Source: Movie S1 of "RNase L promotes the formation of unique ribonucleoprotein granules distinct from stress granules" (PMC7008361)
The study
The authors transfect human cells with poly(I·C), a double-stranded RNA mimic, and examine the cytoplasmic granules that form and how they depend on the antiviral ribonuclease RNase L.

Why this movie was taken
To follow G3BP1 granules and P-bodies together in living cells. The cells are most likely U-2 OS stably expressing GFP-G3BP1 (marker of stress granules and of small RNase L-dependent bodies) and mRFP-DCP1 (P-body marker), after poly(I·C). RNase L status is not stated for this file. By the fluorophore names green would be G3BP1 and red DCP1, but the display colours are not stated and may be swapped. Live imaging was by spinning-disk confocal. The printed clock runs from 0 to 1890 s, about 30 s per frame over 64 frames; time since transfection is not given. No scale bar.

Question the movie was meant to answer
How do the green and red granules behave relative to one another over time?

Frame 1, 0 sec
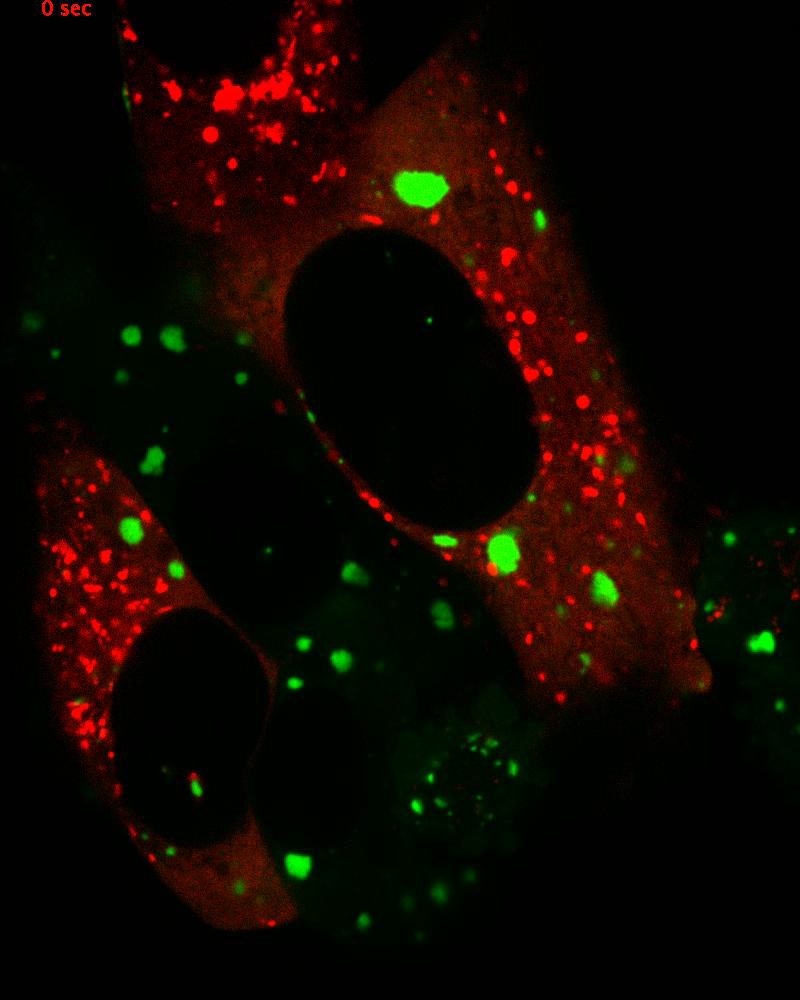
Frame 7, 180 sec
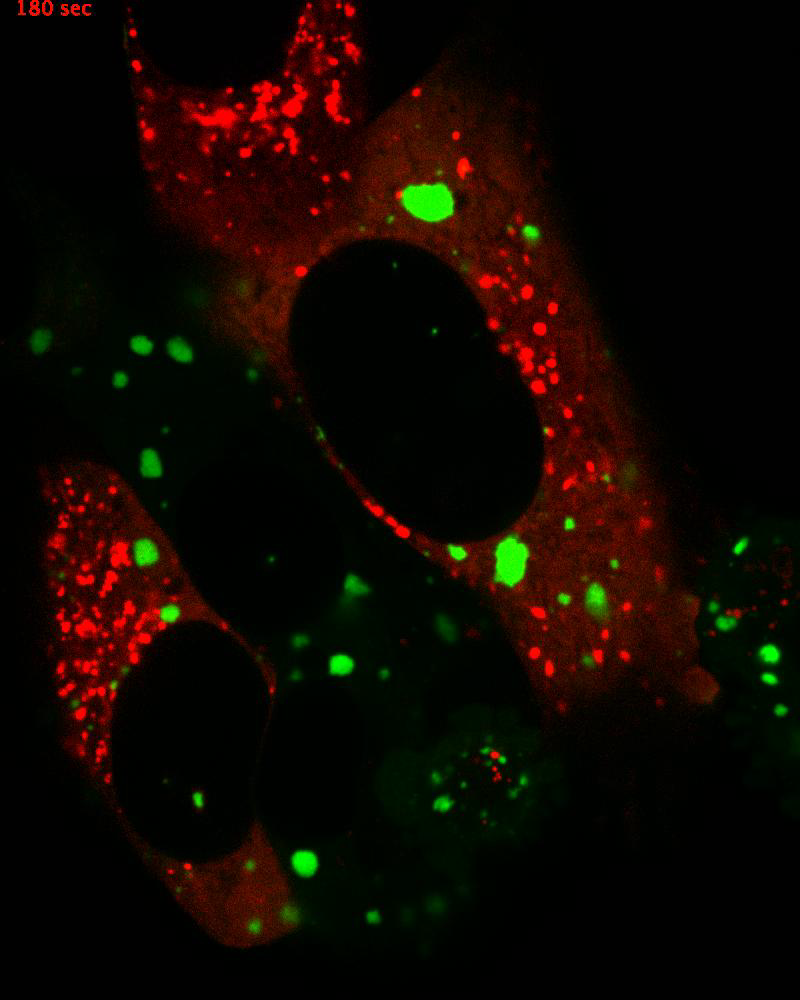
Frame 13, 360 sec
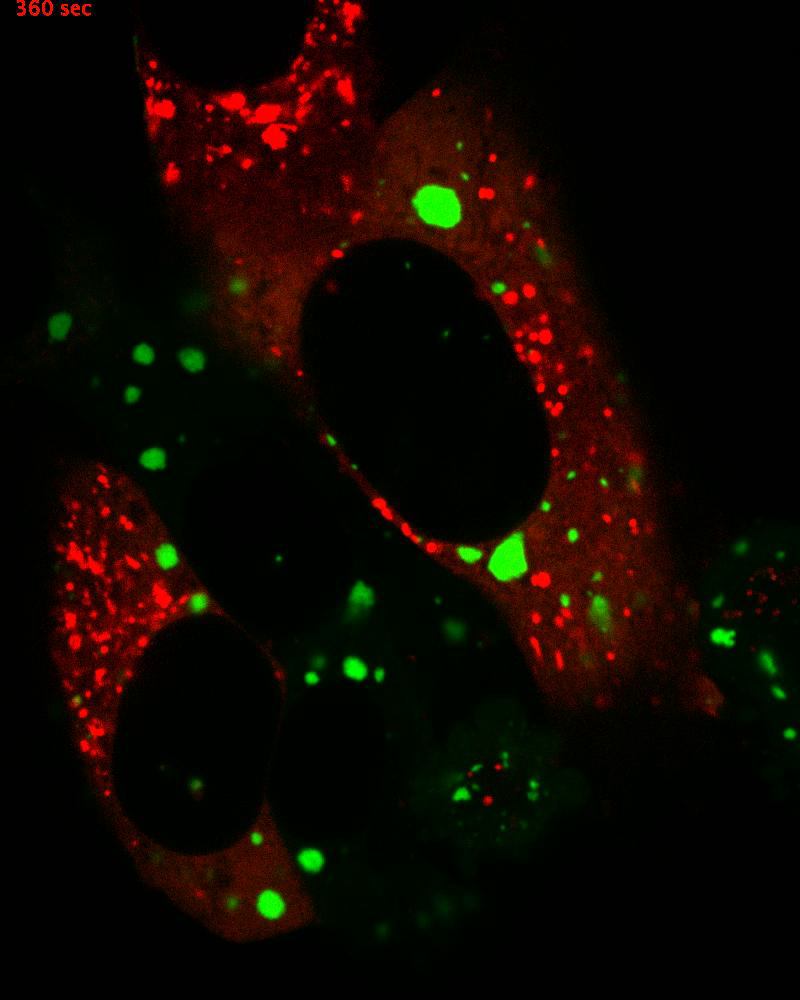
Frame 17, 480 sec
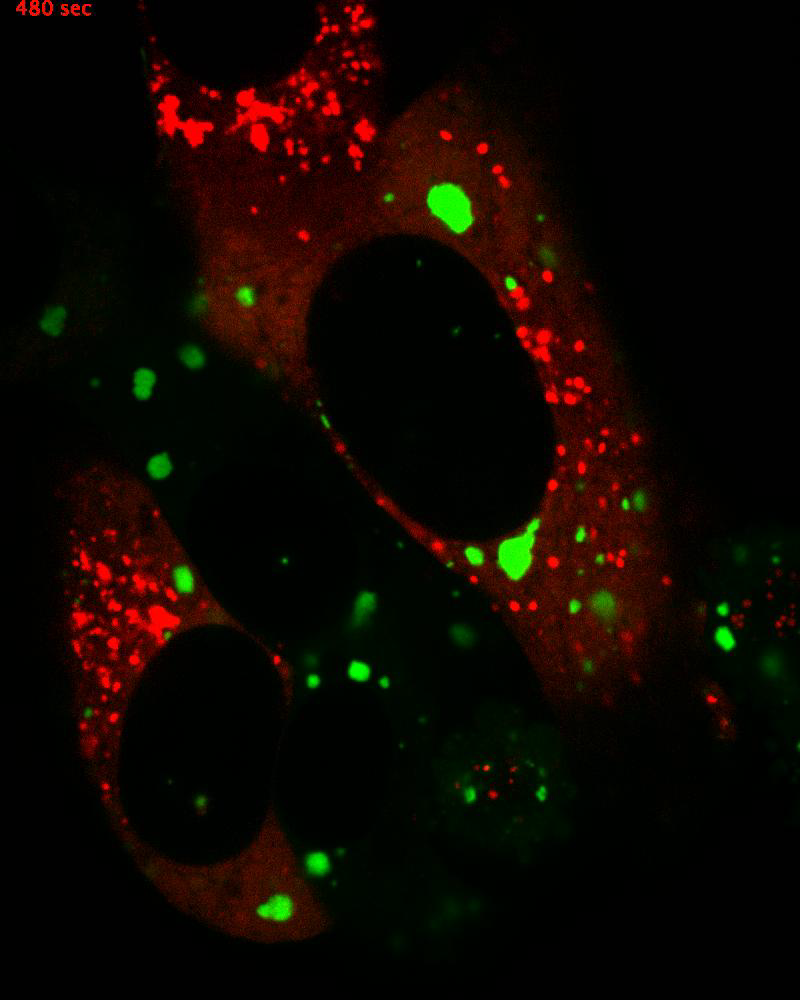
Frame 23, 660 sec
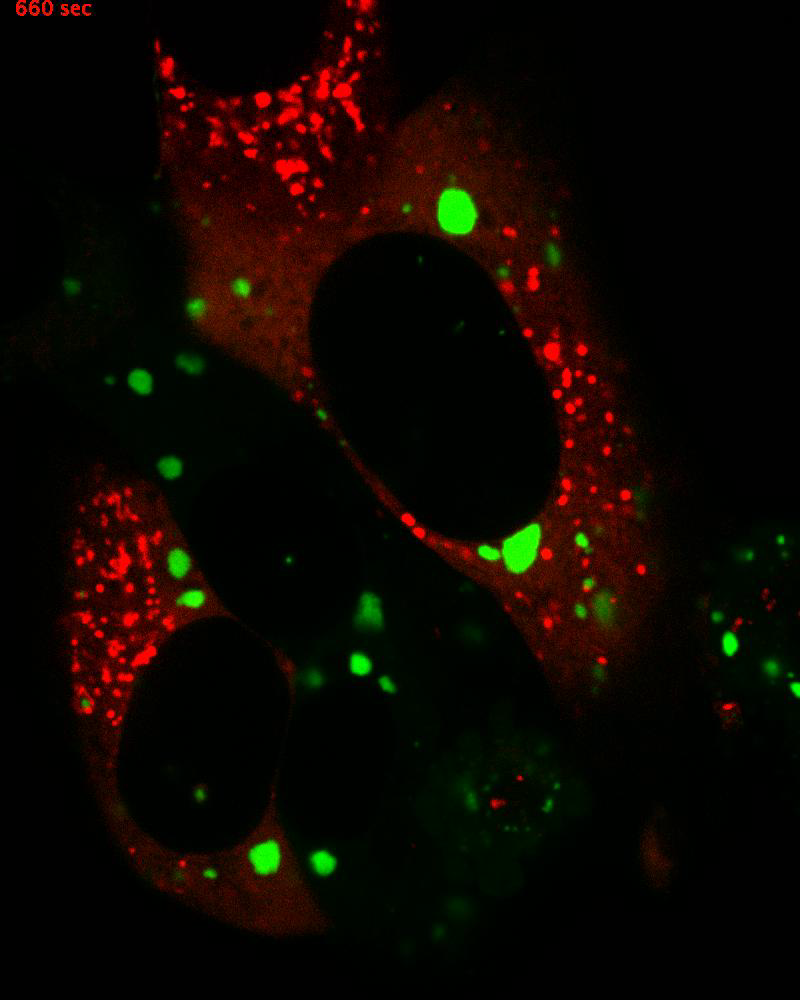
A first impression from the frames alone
The two granule types sort radially, with a growing P-body core inside a ring of small G3BP1 bodies. Seen: the cell starts with scattered small G3BP1 bodies and few P-bodies. By 1380-1890 s many P-bodies occupy the centre and most G3BP1 bodies lie around them. Immiscibility alone does not predict concentric order. Inference: P-bodies may be drawn to the centrosome by dynein, while G3BP1 bodies are displaced outward or held at the periphery. A rising or rounding cell cut by one optical section could give the same pattern, and the bulging outline suggests blebbing.

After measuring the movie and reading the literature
Red granules fill a pre-existing green-granule ring
In one blebbing cell, red-labelled bodies accumulate in the imaged plane inside a ring of green-labelled bodies that was already there at the start, and a second, cropped cell suggests the same layout; the movie cannot show whether the red bodies moved, formed or came into focus.

No z-stack, centrosome, lysosome or caspase marker exists for this movie, so the mechanism cannot be tested. My own first explanation, a whole cell rounding through focus, was tested and not supported: green sharpness inside the cell is flat and its free edge stays at 80-86 px.

What is seen, in one cell of one movie. The lobed cell at lower right is blebbing from the first frame. Red-labelled bodies become far more abundant in the imaged plane, while red elsewhere falls by more than half through bleaching. In frames 41-64 red bodies lie nearer the cell centre than green ones (28-34 against 44-47 px), beyond label shuffling in 18 to 21 of 24 frames depending on threshold.

What the first reading got wrong. The green bodies already surround a nearly empty centre in the first frames. The gap between the radii is about 13 px by frames 9-16 and hardly changes later. So a ring is filled; two mixed populations do not gradually sort. The ring widens by about 8 px late, and contact between colours shows no consistent departure from rotated controls.

Repeats. A second cell, cropped at the right edge, has red nearer its visible centre in 7 of 7 sampled frames, three at p of 0.05 or less, but an earlier fixed-centre test found no such order. I treat it as suggestive. Two flat cells in the one suitable other movie lack the order. No matched blebbing cell was available.

Explanation, inferred. The best reading, at about 45%, is that red bodies sit in a compact organelle-rich core, bordered by G3BP1 bodies, and pass between the imaged plane and neighbouring ones. Red bodies appear and vanish in nearly equal numbers (89 and 76) at similar radii. Against this, appearance exceeds loss at the end (16 against 8), so real assembly or gathering stays at about 30%. The red bodies may not be P-bodies: the cell has no measurable diffuse red, they are clumped, and red fluorescent proteins persist in lysosomes.

Source and literature. The paper reports docking of P-bodies with RNase L-dependent bodies and transient contact with stress granules. Neither the passages searched nor Figs 1, 2, 3, 5 and 6 show radial order in a blebbing cell. Title-and-abstract searches found no match, which is limited. By content the file may be the stress-granule movie, leaving the green bodies' type open.

The layout is real in plane, but rests on one full cell and stays of low interest until a z-stack with organelle markers is made.

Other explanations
1. Real assembly or gathering of P-bodies in the centre (about 30%). For: large red gain against bleaching; no focus loss; net appearance late (16 vs 8). Against: no inward tracks resolved at 30 s; new bodies do not appear at the cell edge; other planes unseen. Dynein or centrosome: untested.

2. The red objects are lysosomal mRFP or autofluorescence, not P-bodies (about 20%). For: median diffuse red is 0 in the lobed cell against 72 and 46 in red cells; clustered, irregular shapes; mRFP and mCherry persist in lysosomes. Against: display scaling may hide faint diffuse signal; no lysosome marker.

3. Mutual displacement or demixing (about 5%). For: green shifts out about 8 px as red fills the core. Against: the ring precedes the red and the gap stops growing. Red-green contact has no consistent departure from rotated controls: above in two of eight windows (0.63 vs 0.51; 0.42 vs 0.37), equal or lower in the rest, at the lowest threshold.

4. Chance: unlikely for late frames, but independent n is one cell plus one cropped cell.

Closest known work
Nearest opened: PMC7008361, same reporters and probably same movie. Same: P-bodies and G3BP1 bodies stay distinct and can touch. Left as new: the in-plane red-inside-green layout and red increase in a blebbing cell, 1 cell plus 1 cropped cell. PMC3931630 (opened): mRFP and mCherry persist in lysosomes; bears on rival 2 only. Not opened, abstracts only: PMC7307175, PMC6679093 (RNase L, stress granules, apoptosis), PMC10368696 (microtubules and P-bodies in fly germline). PMC2171635 and PMC2555928, recalled as possible P-body live-imaging papers, could not be opened and stay untested leads.

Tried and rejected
Repeated frames: none. Saturation in the lobed cell: negligible. Spill from the big red cell: corner excluded. Thresholds: three agree late. Bleaching: works against the red rise. Whole-cell defocus or rounding: not supported, so my first label of artefact was withdrawn.

Right-edge cell: my first test used a fixed centre and a window that can include the big cell; it gave no order (-0.5 to -16.5 px, p 0.13-0.94). With the centre taken from the visible cell in each frame, red is nearer in 7 of 7 frames (+9.8 to +48.6 px), p 0.03-0.31, at or below 0.05 in 3 of 7. The two tests disagree and the crop biases the centre, so it counts as suggestive only.

Flat cells: big cell about its nucleus, red tends nearer (6-24 px), p up to 0.56, nominally about 0.05 or lower in 2 of 7 frames; other1 cells show no order or the reverse (p 0.01 once).

